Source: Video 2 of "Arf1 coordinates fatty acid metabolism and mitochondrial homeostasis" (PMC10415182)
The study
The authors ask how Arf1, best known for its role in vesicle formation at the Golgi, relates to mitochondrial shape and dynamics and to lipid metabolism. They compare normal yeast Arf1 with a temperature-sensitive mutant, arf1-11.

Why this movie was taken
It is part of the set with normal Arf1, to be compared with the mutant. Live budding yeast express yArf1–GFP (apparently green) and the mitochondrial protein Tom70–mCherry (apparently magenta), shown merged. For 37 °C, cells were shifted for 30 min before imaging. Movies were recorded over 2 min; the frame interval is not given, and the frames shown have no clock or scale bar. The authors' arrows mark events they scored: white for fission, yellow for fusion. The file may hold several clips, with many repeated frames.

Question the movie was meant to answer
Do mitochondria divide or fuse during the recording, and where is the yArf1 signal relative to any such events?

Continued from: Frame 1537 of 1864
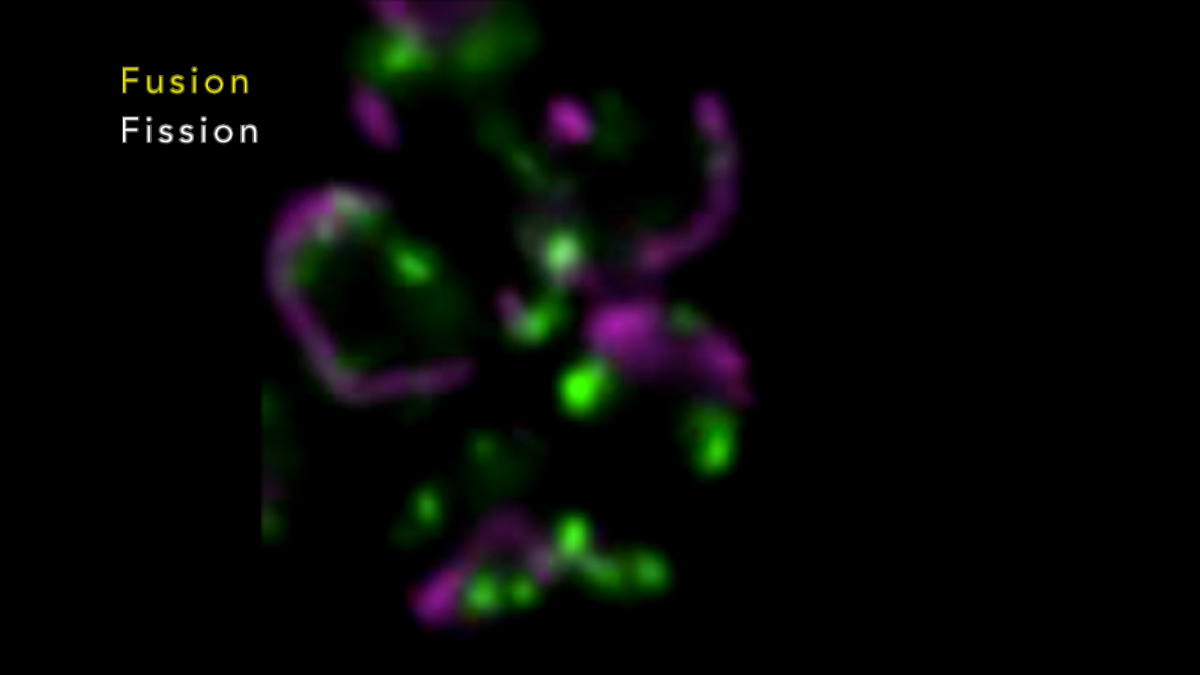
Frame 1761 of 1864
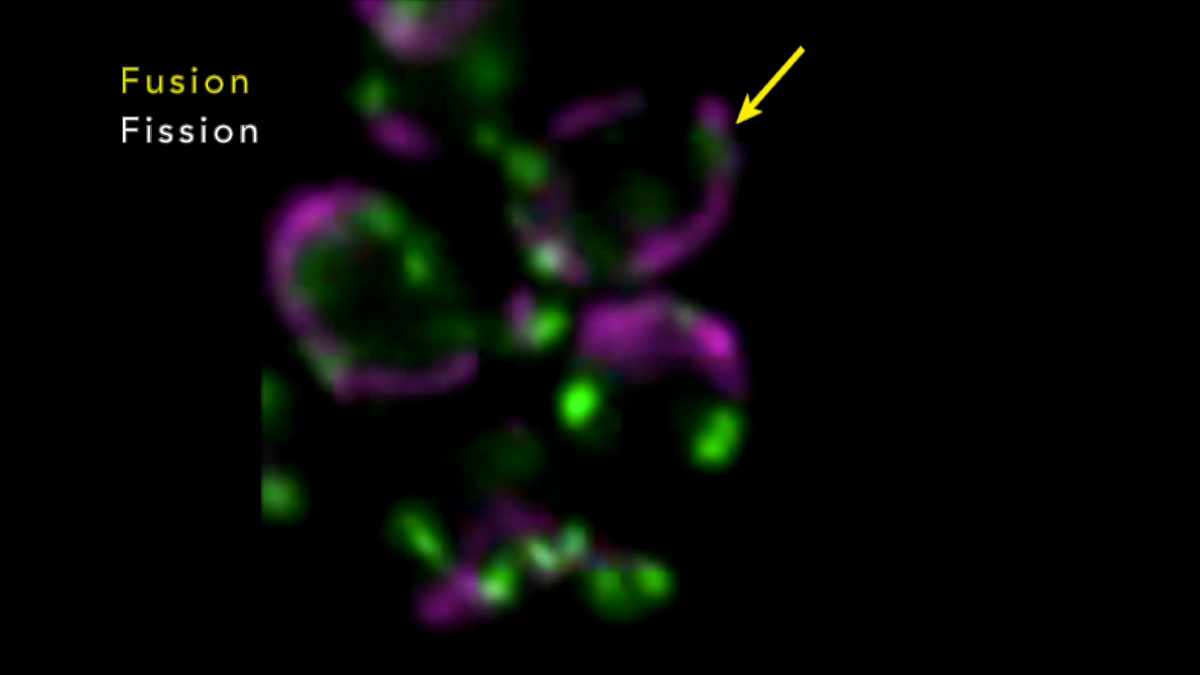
The upper cell's mitochondrion appears to divide and then re-fuse at the same site. In this replay, the Tom70-marked tip is continuous with its tubule at first, becomes a small piece beyond a dim gap, then meets the tubule again at the authors' fusion arrow. In the first showing they marked fission for the partings before and after this moment, so their scoring reads as division, fusion, then a second division. Such quick reversal could let a tip part and rejoin without lasting fragmentation, though Tom70 contact cannot show that the matrices merged.

yArf1 overlaps the tubule below the tip before the gap, lies about half again as bright at its facing end while the pieces are apart, spreads along the inner side as they meet, and then strengthens further while they are joined. The first rise goes along with the opening gap rather than clearly leading it, so it need not have triggered the first break, although faint Arf1 was already there. One persistent pool flanking opposite outcomes again suggests Arf1 does not decide between them.

The left cell's tubule stays unbroken while yArf1 spreads along its inner side.

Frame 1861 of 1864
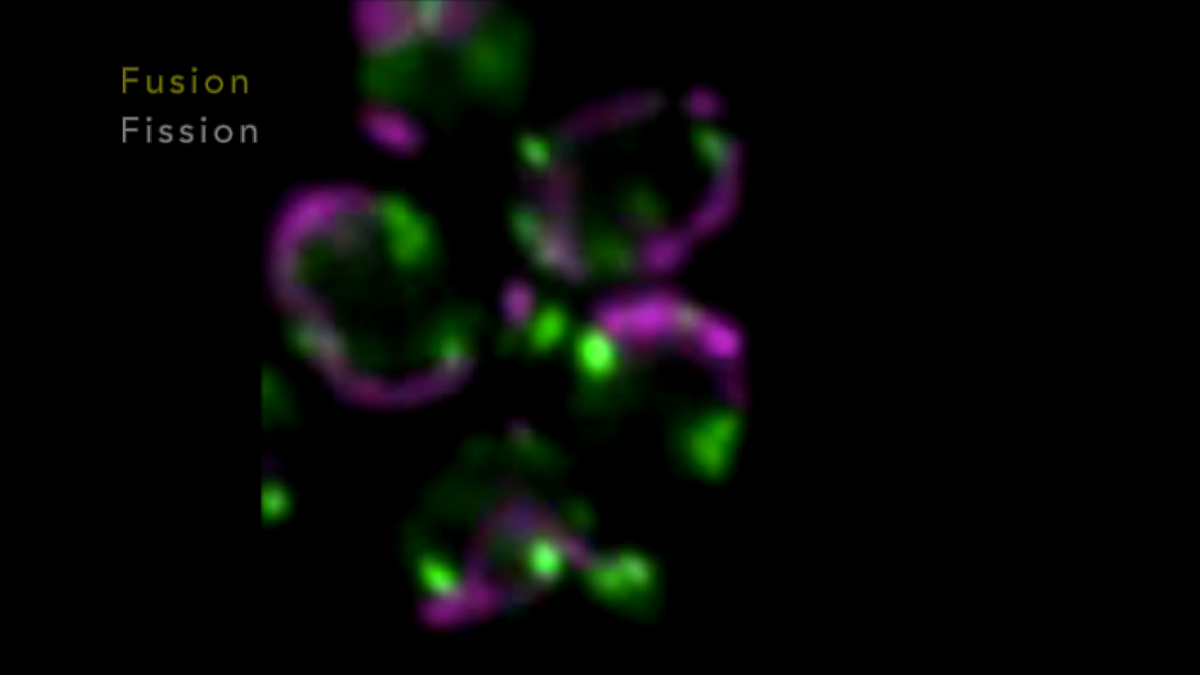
The upper cell's mitochondrion does not stay fused: after the scored rejoining, Tom70 thins below the tip, then a dim gap opens and lasts to the end as the tip shifts toward the mitochondrion along the upper edge. No arrow marks this parting in the replay, but in the first showing the authors' fission arrow pointed to the same one, so they count it as a second division. The rejoining in between may still have been only brief outer-membrane contact. yArf1 gathers into a brighter spot at the tubule's facing end while Tom70 still bridges the site, and stays there as the gap widens. The order fits recruitment before the cut, though a Golgi element moving into place would look alike. This repeats the first showing and adds no independent event.

The left cell's tubule stays unbroken although yArf1 gathers at both ends. Across the clips, mitochondria with normal Arf1 both divide and fuse, with yArf1 beside every scored site. Contact elsewhere without remodelling makes this a correlation, to be tested with arf1-11.

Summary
Budding yeast remodel their mitochondria by division and fusion, while Arf1 cycles between cytosol and membranes. Many yArf1 puncta are probably Golgi. The opening card gives 37 °C. Times are file frames, since the movie shows no clock and its repeats are replays. In clip 1, the lower cell's edge piece joins another segment (133–357, bridge by about 313) and stays joined (to 453). In the replay, a yArf1 punctum travels to the upper right cell's loop (461–685); the tubule pinches only after it arrives, then apparently divides (by 785). In clip 2, the left cell's thin strand, with yArf1 at its tip, meets the upper tubule (833–1061, continuous from about 977–1001) and stays joined (to 1161). In clip 3, the upper cell's tubule tip separates from its tubule (1209–1433), meets it again, and parts once more (by 1533); the replay shows the same sequence (1537–1861). yArf1 lies beside every scored site, but many contacts elsewhere cause no visible change.

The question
Answered for occurrence and position, not for cause. At 37 °C, mitochondria with normal Arf1 are scored as dividing and fusing: fissions at 461–785, 1209–1373 and 1445–1533; fusions at 133–357, 833–1061 and 1537–1761. The last two fissions and last fusion are at one site. yArf1 is beside each site before the Tom70 connection changes: it travels in before the first fission, lies at facing ends before the fusions, and in clip 3 is faint at first and about doubles before the second parting. Events were selected, tubules can leave focus, Tom70 reports only the outer membrane, and the left cell's tubule in clip 3 stays whole despite repeated yArf1 contact (1209–1861). The study's movie of ∆arf1 cells at 37 °C (Video 8) also carries fission and fusion arrows, so Arf1 is not strictly required, although Arf2 can keep cells alive without it (PMC8619211). Its arf1-11 movie at 37 °C (Video 4) shows compact mitochondria and, as far as found, only a fusion arrow; scored rates are needed.

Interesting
1. One mitochondrial tip parts, rejoins and parts again beside persistent yArf1 (1209–1533), and the authors mark all three steps. The site may be a lasting hotspot where other machinery sets the outcome. Confidence is moderate for the sequence, low for true fusion. Fast volumetric imaging with labelled Dnm1 and Fzo1, plus photoactivated matrix protein, would test it.

2. yArf1 reaches the first fission site as a discrete body moving along an intact tubule, and Tom70 there falls to about half, then to about a fifth, only after it arrives (461–785). This may be a Golgi element or vesicle helping constriction or scission. Confidence is moderate for movement and order, low for function. Imaging with Sec7, Mnn9 and ER markers would identify it; acute Arf1 removal would test whether tubules then fail to pinch or to divide.

3. yArf1 falls to about half or less after the two lasting fusions (by 453 and 1161), but after the rejoining that does not last it rises and the tip parts again (1401–1533). Loss of Arf1 may accompany completed fusion, and its build-up may precede division. Confidence is low, with three cases and possible focus drift. Many unselected events should be scored, and Arf1 GTP hydrolysis slowed.

